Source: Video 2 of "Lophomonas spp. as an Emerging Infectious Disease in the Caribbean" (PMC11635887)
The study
The authors describe two elderly patients in the Caribbean with respiratory illness whose airway samples were examined by microscopy. The literature disputes whether bodies of this kind in airway samples are multiflagellated protozoa (Lophomonas spp.) or the patient's own ciliated bronchial epithelial cells. Features used to tell them apart include overall shape, the arrangement of hair-like projections, the position of a nucleus and the type of movement.

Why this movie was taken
To record a body of this disputed kind in a bronchial lavage specimen, probably from a 71-year-old man in intensive care, at lower zoom than the companion video. It is a single light-microscope view; no fluorescent marker or genetic label is mentioned. Stain, magnification, scale and frame interval are not given. Many of the file's frames are duplicates.

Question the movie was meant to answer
What are the shape, surface projections, internal features and movement, if any, of the body in the specimen?

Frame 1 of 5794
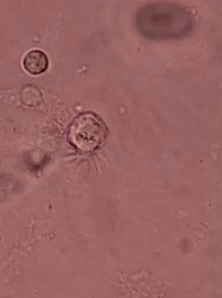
The body at the centre is a single rounded cell that carries its motile-looking apparatus at one pole: a fan of separate, hair-like projections spreads from that side, and the rest of its surface looks bare. Two systems could build this. A ciliated bronchial cell normally stands in an epithelial sheet, with hundreds of short, similar cilia on its apical face. Dynein motors bend them in coordinated strokes that move mucus, and the nucleus lies toward the base. Once detached, such a cell can round up and keep beating while its ATP lasts. Lophomonas, known from cockroach guts, bears a flagellar tuft with its nucleus held in a calyx just beneath, and its flagella are described as longer, uneven and less coordinated.

Here the cell has a distinct dark rim and a granular interior, with coarse dark granules toward the tufted side. I cannot identify a nucleus, calyx or terminal bar. The splayed projections probably mean loose spacing or bending in different directions, which does not settle identity. Around it lie a smaller, sharply bounded round cell, a paler one and granular material, probably inflammatory cells and debris. Whether the tuft beats, and how, needs later frames.

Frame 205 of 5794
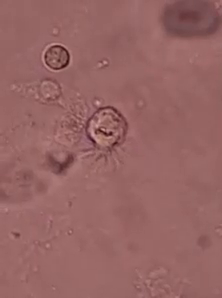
The cell is beating rhythmically. Three times in these 205 frames its projections leave a sideways splay beneath the granular material, gather over about 20 frames into a downward fan, hold it briefly and return within about 10 frames. The cycles come about 60 frames apart, and most of each is spent in the splay. The distinct projections change posture in the same excursion, so they act together. The cell is therefore probably still alive, with dynein using ATP to slide microtubules inside each projection. That machinery drives both cilia and flagella, so motility alone does not identify the cell. A slow sweep, a quick return and a pause recall the recovery stroke, effective stroke and rest of a cilium, but the unknown interval prevents a rate in beats per second.

The body answers each sweep. In each fan its interior turns about 15°, bringing the tufted pole toward the granular material, and then turns back. The bases of the projections are carried about 10° with it while their outer parts mostly lag, so the projections bend against the body. The beating does not carry the cell anywhere; the whole field drifts together. The cell may be held by the granular material, or its stroke may be too weak for propulsion.

What I called coarse granules now looks more like a short, curved dark line that turns with the cell, perhaps a fold or aligned granules. It is not an identifiable nucleus or calyx.

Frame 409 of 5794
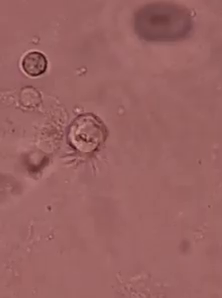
The cell keeps beating without moving away: it makes three more sweeps into the fan, again about 60 frames apart, and its body turns toward the granular material and back with each. There is no sign of beating failing. During the second sweep a dark edge crosses the view and the whole field then jumps, which is a disturbance of the microscope or camera and not movement of the cell. Near the end the recording goes blank, and when the picture returns it shows the opening view again, with cell, debris and tuft as in frame 1.

The projections fan from an arc of one pole, where the dark rim thins and the cytoplasm bulges slightly, and most reach roughly half the cell's width. The body is about 1.7 times as wide as the nearby round cell. If that neighbour is a small leukocyte of about 8 µm, the body is about 14 µm and the projections about 7 µm, a usual length for bronchial cilia, whereas Lophomonas is described as 20–60 µm across (PMC4077114). That leans toward an epithelial cell, but without a scale it is only a guess. Only about ten projections are distinct; others may be clumped or out of focus.

The internal dark line has joined into one bold stroke before the blank and is separate specks after it. That change belongs to the restart, since the opening view also had specks; focus probably differs between the start and end of the clip. No nucleus or calyx is identifiable.

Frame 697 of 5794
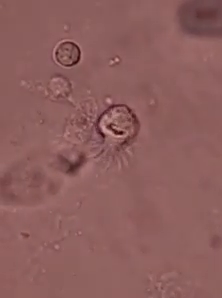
The cell shows nothing new here: its tuft, its neighbours and the drifting debris go through the same positions in the same order as in frames 1 to about 285, so this is a second showing of the same clip. It cannot count as further beating. What it does is confirm the earlier sequence. The projections drop from the splay into the fan four times and begin a fifth drop at the end, with the body turning about 15° each time and turning back. In the splay the internal line lies level and breaks into specks; in the fan it tilts, sharpest at the end. The return to each posture is real, but it needs no spring, because drag would turn the body back whenever the projections reverse.

The line could border a fold, a vacuole or a nucleus. I still see no definite nucleus or calyx, which says little by itself, because the nucleus of Lophomonas is usually not visible by light microscopy either (PMC4077114).

More projections are distinct at the end, about a dozen or more, arising from a broad pale zone at the pole, so my earlier count was partly limited by viewing angle. A broad base fits a ciliated apical face somewhat better than a compact flagellar tuft, but it is not decisive.

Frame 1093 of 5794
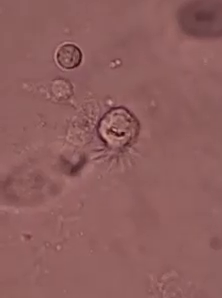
The cell's tuft makes six sweeps in this interval, at the same regular spacing as before, so it does not hold one splay and the beating does not become smaller or slower. Views taken mostly during the long stay in the splay could give that false impression. The interval also adds no new behaviour: it finishes the second showing of the clip and then repeats its opening stretch, to about frame 270. It therefore says nothing about ATP running down or mucus drag increasing.

In the splay, the projections nearest the granular material look thick and tapered, probably several cilia or flagella lying together, so counting strands underestimates their number. These are also the ones that fold down most when the tuft enters the fan.

The internal bar changes in two ways. It tilts with every sweep as the body turns, and it goes from bold to broken when the clip restarts while the tuft is splayed, which focus can explain. Both readings are therefore needed. The structure still shows no definite nucleus or calyx.

The cell keeps its dark rim and its place beside its neighbours, with no sign of rupture or propulsion. Its identity remains unsettled.

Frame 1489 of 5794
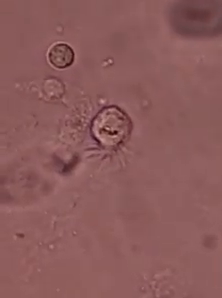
The cell's tuft again makes six full sweeps, each from the splay beneath the granular material into the downward fan and back, with the body turning toward that material and back each time. The near-repeat of one posture among the views comes from the long pause in every cycle, not from slower or smaller beating. The stretch also replays the clip, from about frame 270 to its end and then from its start, so it holds no new evidence on how long motility lasts.

The cell's dark rim and the internal bar look strongest late in the clip, and both are paler and the bar more broken after it restarts. A focus difference between the two ends of the clip explains this better than a change in the cell, so the rim is probably largely a refractive edge and not evidence of a thick wall. The cell remains intact, and nothing new separates ciliated epithelium from a flagellate.

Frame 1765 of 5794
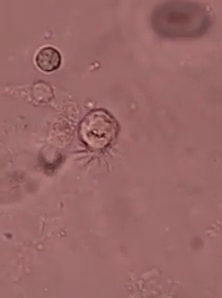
The cell's tuft works through its full range, with four sweeps into the downward fan and back to the splay beneath the granular material. These views repeat the last part of the clip and then its first 130 or so frames, so they neither extend the beating nor show a recovery. Dynein probably drove the bending when the clip was made; its rate in beats per second remains unreadable.

The cell body rocks with the tuft. In the fan the internal bar is tilted and mostly continuous; in the splay it lies flatter and, early in the clip, breaks into specks. The whole interior turns by about 15°, not the bar alone, so real turning of the cell causes the tilt, while focus affects how continuous the bar looks. The cell returns to the same place beside the granular material. Mucus or debris could hold it there, though I see no attachment strand, and reversing drag alone could rock it back. A held epithelial cell or flagellate could both behave this way.

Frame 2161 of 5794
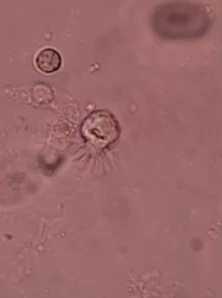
The cell makes six sweeps here, alternating between its splay beneath the granular material and the downward fan; it does not stay splayed for most of the interval and then change once. All six repeat sweeps already shown, from about frame 127 to the end of the clip and again from its start.

The replay makes the mechanics clearer. As the tuft enters the fan, the body turns about 15°, which brings the pale tufted pole toward the granular material and tilts the bar. The bases of the projections are carried with it, while the projections nearest that material fold the other way and the outer parts mostly lag. Opposite turning is what drag should produce when projections push on fluid, whether the cell is held or not. This supports active, probably dynein-driven bending.

In the fan the dark rim opens widely at the tufted pole and pale cytoplasm bulges there. A faint rounded area beyond the bar, away from the tuft, could be a nucleus, but its border is too incomplete to count as evidence for an epithelial cell. The cell and its neighbours shift together, so it is still not swimming.

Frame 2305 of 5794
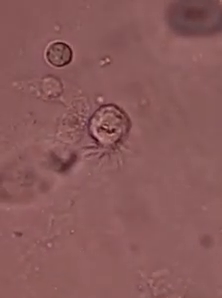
The cell sweeps its tuft twice, and its body turns with it. The projections start out of the fan, lie splayed beneath the granular material, slant through intermediate positions into the fan, return quickly, and repeat this before ending in the splay. The intermediate slants are stages of one continuous movement, and they belong mainly to the slower swing into the fan, because the return is too quick to leave many. The whole stretch repeats about frames 116 to 260 of the first showing, so it adds no further sweeps.

The bar tilts in both fans and levels in the splay, as it did in the first showing. The cause is turning of the whole interior, not focus drift, since the round cell beside it keeps much the same sharpness through these sweeps. The tufted pole starts to open as the tuft slants and is widest in the fan. Projections shift within a few frames of one another, so any lag between neighbours is too small to read here.

The faint rounded area beyond the bar persists, but could be a nucleus or a vacuole. The cell does not swim, and its identity remains open.

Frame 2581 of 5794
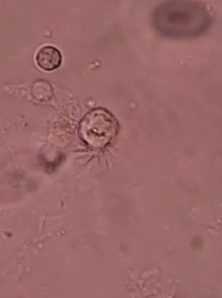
The cell goes on rocking as its tuft makes four sweeps from the sideways splay into the fan and back. They repeat the end of the clip and then its opening, so they cannot show that bending continues unfailingly beyond it. The rate in beats per second remains unreadable.

The internal bar tilts most in each fan and lies flatter in the splay, as expected if the body counter-rotates. The pale tufted pole begins to open while the tuft is still slanting out of the splay, before the fan is complete, so its opening follows the turning of the body, with focus changing how clear it looks.

A thin strand seems to join the paler cell to the granular material, which abuts the tufted cell, and the three keep their spacing as the field drifts. Shared mucus or cell remnants may therefore hold the cell, although no strand visibly reaches it and everything else drifts by the same amount too. No definite nucleus or calyx appears, so its identity remains open.

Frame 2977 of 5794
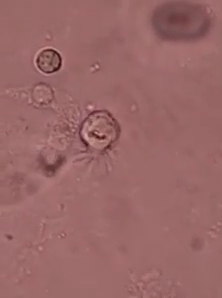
The cell's tuft does not linger: it makes six sweeps in this interval, each a slant out of the sideways splay, a downward fan and a quick return. Together they repeat almost one whole showing of the clip, so they add no new beating. The internal bar steepens in each fan and flattens on each return, which still fits a body counter-rotating against drag from dynein-driven bending. The bar's continuity is a poorer guide, because it also becomes bold in the splay late in the clip. In some fans it looks like two dark edges around a pale slit, perhaps a fold or the margin of a vacuole.

Constant spacing during drift is weak evidence for shared tethering, because the separate round cell and scattered particles shift almost equally, as expected from stage or camera movement. The cell's failure to swim away still stands. The pale pole opens in the fan, but no definite nucleus, calyx or terminal bar appears, so its identity remains open.

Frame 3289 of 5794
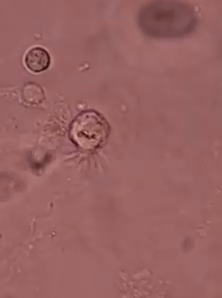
The cell makes four sweeps of its tuft while staying beside the granular material, each evenly spaced from the next, with no pause beyond the usual stay in the splay. They repeat the middle and end of the clip, after which the opening view returns. Nothing here therefore tests whether motility fails or recovers.

The internal bar steepens in the fans and levels in the splay, so the body is still probably counter-rotating against drag. In the earlier fans of the clip the bar opens into two dark edges around a pale slit, while in the later ones it thickens into a bolder stroke. Since the body turns by a similar amount in these fans, focus probably decides which form is seen. A fold or vacuole margin would fit both. It is not a convincing nucleus or calyx, so identity remains open.

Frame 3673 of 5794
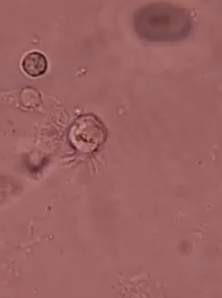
The cell completes six full sweeps here, one whole showing of the clip, so there is no lull and no limit to modest bending. Each time the projections nearest the granular material fold down into the fan, the body turns toward that material, and both return quickly. The last view is the opening view again, after a blank.

Later in the clip the cell's rim darkens and its internal bar joins into one bold line, and the granular material gains a sharper rounded outline. All are paler, and the bar is split, once the opening view returns. These changes recur together at the same stage of each showing, so focus probably contributes much of them.

The rounded outline suggests the granular material may be a degenerating cell, still joined to the paler cell by a thin strand. The tufted cell stays beside it as the field shifts, and shows no definite nucleus or calyx.

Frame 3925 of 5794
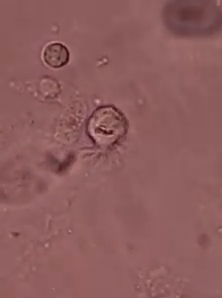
The cell makes four full sweeps, repeating the first 246 or so frames of the clip. The projections leave the splay beneath the granular material, slant into the fan and return quickly each time, and the view ends in the splay. The internal bar steepens in each fan and flattens on each return, so the body still seems to counter-rotate against drag from probably dynein-driven bending. Because this is a replay, it is not evidence of recovery after a lull.

By the end the projections look shorter and more crowded beneath a pale neck of cytoplasm, with the dark rim pinching in on either side. The granular material also becomes more sharply outlined, so focus probably explains much of this; bending out of the plane could also shorten the projections. The tuft's base still spans a fairly broad pole, but no terminal bar, nucleus or calyx is identifiable, so this does not settle the cell's identity.

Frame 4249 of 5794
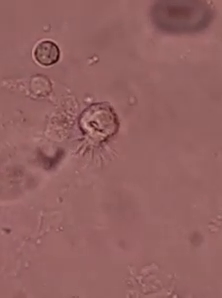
The cell sweeps its tuft into the fan five times, the last of them still held as the interval closes. These repeat the end of the clip, including the dark edge and jump of the whole field, and then its first 167 or so frames. The internal bar steepens in each fan and flattens between them, as expected if drag turns the body against its tuft. Beats per second and lag between neighbours remain unreadable.

The projections are long and separate again, as at this stage of the earlier showings, so their shortening was bending out of plane or focus, not loss or retraction. In the last fan the rim opens on the side nearer the granular material, and the projections spring from a broad pale pole. That base fits a ciliated apical face a little better than a compact flagellar tuft, but shows no terminal bar.

The bar borders a smooth, rounded area away from the tuft, possibly a nucleus or vacuole. The far rim looks slightly angular in this fan, which could be membrane distortion or just tipping. Identity stays open.

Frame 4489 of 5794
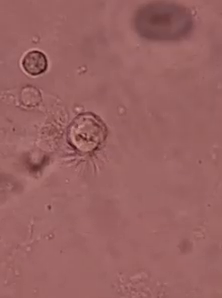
The cell comes out of the fan and completes three more sweeps and returns, all repeating the rest of the clip from about frame 167. The internal bar levels and steepens in step with them, which still fits a body turning against drag on its tuft. Beats per second and lag between neighbours remain unreadable.

The last change is not something the cell does. After a blank, the clip starts again, and the final view closely reproduces frame 1. The bar's scattered specks, the softer rim and the second, inner contour away from the tuft are features of that opening view, and the strand between the paler cell and the granular material is fainter there as well. Focus at the start of the clip probably differs from that at its end. The inner contour could be an edge of cytoplasm, a vacuole or refraction; it is not a definite nucleus.

The far rim is smoothly rounded in the opening view, so its angularity in the fan was probably tipping or focus, not lasting membrane damage. Identity stays open.

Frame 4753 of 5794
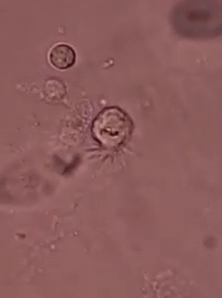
The cell drives its tuft through four sweeps, repeating the first 262 or so frames of the clip. The projections leave the sideways splay, slant into the fan and return quickly to reach beneath the granular material each time. The internal bar steepens in each fan and levels on each return, which still fits a body rocking against drag on its tuft. As a replay, this cannot show whether the bending, probably dynein-driven, later runs down.

The far rim turns slightly angular in the fans and is rounder between, in the same way in each showing. Its coming and going with the sweep fits reversible tipping or slight deformation better than membrane damage. Specks along an inner arc beneath that rim persist even when the bar is bold, so the inner contour may be real. With the bar, it frames a rounded pale area that could be a nucleus, a vacuole or granule-free cytoplasm. No calyx or terminal bar is identifiable, so identity stays open.

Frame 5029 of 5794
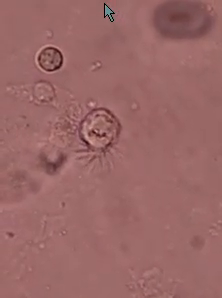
The cell sweeps its tuft into the fan four times, repeating the end of the clip and then its first 130 or so frames. The internal bar steepens in each fan and levels on each return, as expected if drag rocks the body against its tuft. The cell shifts only with its neighbours, so it is still not swimming. No new beating is recorded.

The specks along the inner arc persist through the later postures, which supports a real granule-lined boundary around the pale area, though not specifically a nucleus.

A faint outline arcs from the paler cell over the granular material toward the tufted cell. It was already there in the opening views, and it returns because the clip restarts, so it is a standing feature seen at one focus. The paler cell may therefore be the nucleus or remnant of one spread, degenerating cell, with the granular material as its cytoplasm. Such debris could hold the tufted cell, but its identity stays open.

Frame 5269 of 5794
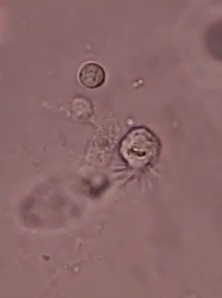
The cell sweeps its tuft into the fan four times and returns to the splay each time, repeating about frames 130 to 370 of the clip. Its internal bar is steeper in the fans and flatter in the splay, which still fits a body rocking against drag on its tuft. The tufted cell and its neighbours shift together by similar amounts, and the field jump late in the interval moves everything at once, so this is field movement, not swimming. As a replay, it adds nothing about whether bending fails.

The arc I read as the outline of one spread cell fades by the end, while the strand from the paler cell and the granular material's own rounded border become clearer. The same exchange happens at this stage of each showing, so focus moving to a different depth probably explains it. The fading therefore does not count against a single spread cell, nor does it establish one.

The bar still looks consistent with a fold or vacuole margin. No definite nucleus, calyx or terminal bar settles the cell's identity.

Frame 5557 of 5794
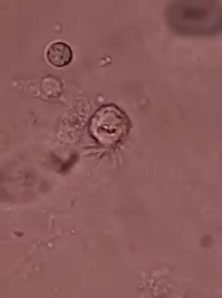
The cell completes four sweeps of its tuft here, not one slow graded sweep. The views fall at different stages of separate cycles, so their order suggests a slower movement than the cell makes. All repeat the clip, from its last frames through the restart to about frame 251. In each cycle the internal bar steepens as the body turns and levels as it returns, as expected when the projections, probably dynein-driven, bend against it.

In the fan, the pale area beyond the bar looks smoother and rounder, with specks between it and the far rim. A nucleus there, away from the tuft, would fit a ciliated epithelial cell better than Lophomonas, whose nucleus, when it can be seen, lies just beneath its flagella (PMC12199965). A vacuole would look similar. No terminal bar or calyx is identifiable, so identity stays open.

The arc from the paler cell over the granular material is visible again because the opening views have returned. One spread, degenerating cell remains plausible.

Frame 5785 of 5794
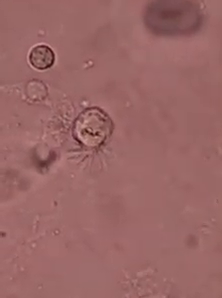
The cell makes three more sweeps before the file ends, and all of them repeat earlier ones: the end of the clip, then its first 75 or so frames. The projections slant into the fan and return quickly each time, while the internal bar steepens and levels as the body turns. The file stops partway through a showing, so its end is not an end point for the cell. How long the machinery, probably dynein-driven, kept working is unknown. The cell keeps its place among its neighbours and never swims.

In the fans the rim opens on a broad pale pole bearing the projections, and specks still line the far side of the rounded pale area. A wide base, projections that sweep together, and a possible nucleus away from the tuft lean toward a detached ciliated bronchial cell over Lophomonas, whose flagella are described as irregular in movement (PMC4077114). Without a confirmed nucleus, terminal bar or calyx, or a beat rate in real time, this movie alone does not settle identity.

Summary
The system is one rounded cell with a motile tuft at one pole. Debris, drift and tuft repeat together about every 408 frames, with blank frames at some joins, so the file is a short clip shown about 14 times. Frames 411 and 4489 nearly reproduce frame 1. Independent evidence ends near frame 390.

Within that one clip the cell beats rhythmically. About six times its projections leave a sideways splay beneath the granular material, slant over some 15–20 frames into a downward fan, hold briefly and return within a few frames; the cycle takes about 60 frames (fans near 41, 101–111, 161–171, 221–231, 281–291 and 351–361). The distinct projections move in the same excursion. Dynein, using ATP, probably drives them. In each fan the body turns about 15°, bringing the tufted pole toward the granular material, and the internal bar tilts with it. The bases turn with the body while the nearest projections fold the other way and the outer parts mostly lag, as expected from drag. The cell makes no headway relative to its neighbours.

Rhythmic beating and return to each posture are therefore real within the clip. Apparent lulls, recoveries and endurance beyond it came from sparse views of a replay. Bold or broken bar, rim strength and the outline of nearby material follow the stage of the clip, probably through focus.

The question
The movie answers this partly. The cell is rounded, about 1.7 times as wide as the neighbouring round cell, with a dark, probably largely refractive rim; about a dozen distinguishable projections, roughly half a cell width long, fan from a fairly broad pole (frames 1, 101, 161). Its tuft sweeps together about every 60 frames and its body rocks without swimming (frames 1–390). Beats per second cannot be given. If the file plays at 30–60 frames per second in real time, this would be 0.5–1 per second, far slower than the more than 10 per second of airway cilia (PMC7468155); slowed playback, lost frames or a failing cell could explain that. Inside are coarse granules and a dark, curved bar. No definite nucleus, calyx or terminal bar appears. The broad base and shared sweep lean toward a detached ciliated bronchial cell; Lophomonas is described as 20–60 µm across with irregularly moving flagella (PMC4077114). Without a scale or real-time rate this does not exclude it.

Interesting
1. The body turns against its bending projections in every cycle. The confidence in the turning is high, since six sweeps in one clip agree; confidence that mucus or debris holds the cell is low, because drag alone could rock it back. High-speed imaging, at 150 frames per second or more as advised for cilia (PMC9178357), before and after gentle mucolytic treatment, would test whether such cells swim once freed.

2. The granular material beside the cell seems joined to the paler round body by a strand, clearer late in the clip (frame 331), and by a faint arc, clearer early (frames 1, 131). Together they could be one spread, degenerating cell whose nucleus is the paler body. My confidence is low. DNA and membrane dyes with a focus series would show this.

3. The bar borders a rounded pale area away from the tuft, edged by specks and clearest in the fan (frames 101, 111, 161). It could be a nucleus, a vacuole or granule-free cytoplasm. My confidence in the area is moderate, and in its identity low. DNA staining with cytokeratin labelling, or electron microscopy of axonemes and calyx, could resolve it. Sequencing would help more than PCR alone, for which non-specific amplification has been reported (PMC13593664).

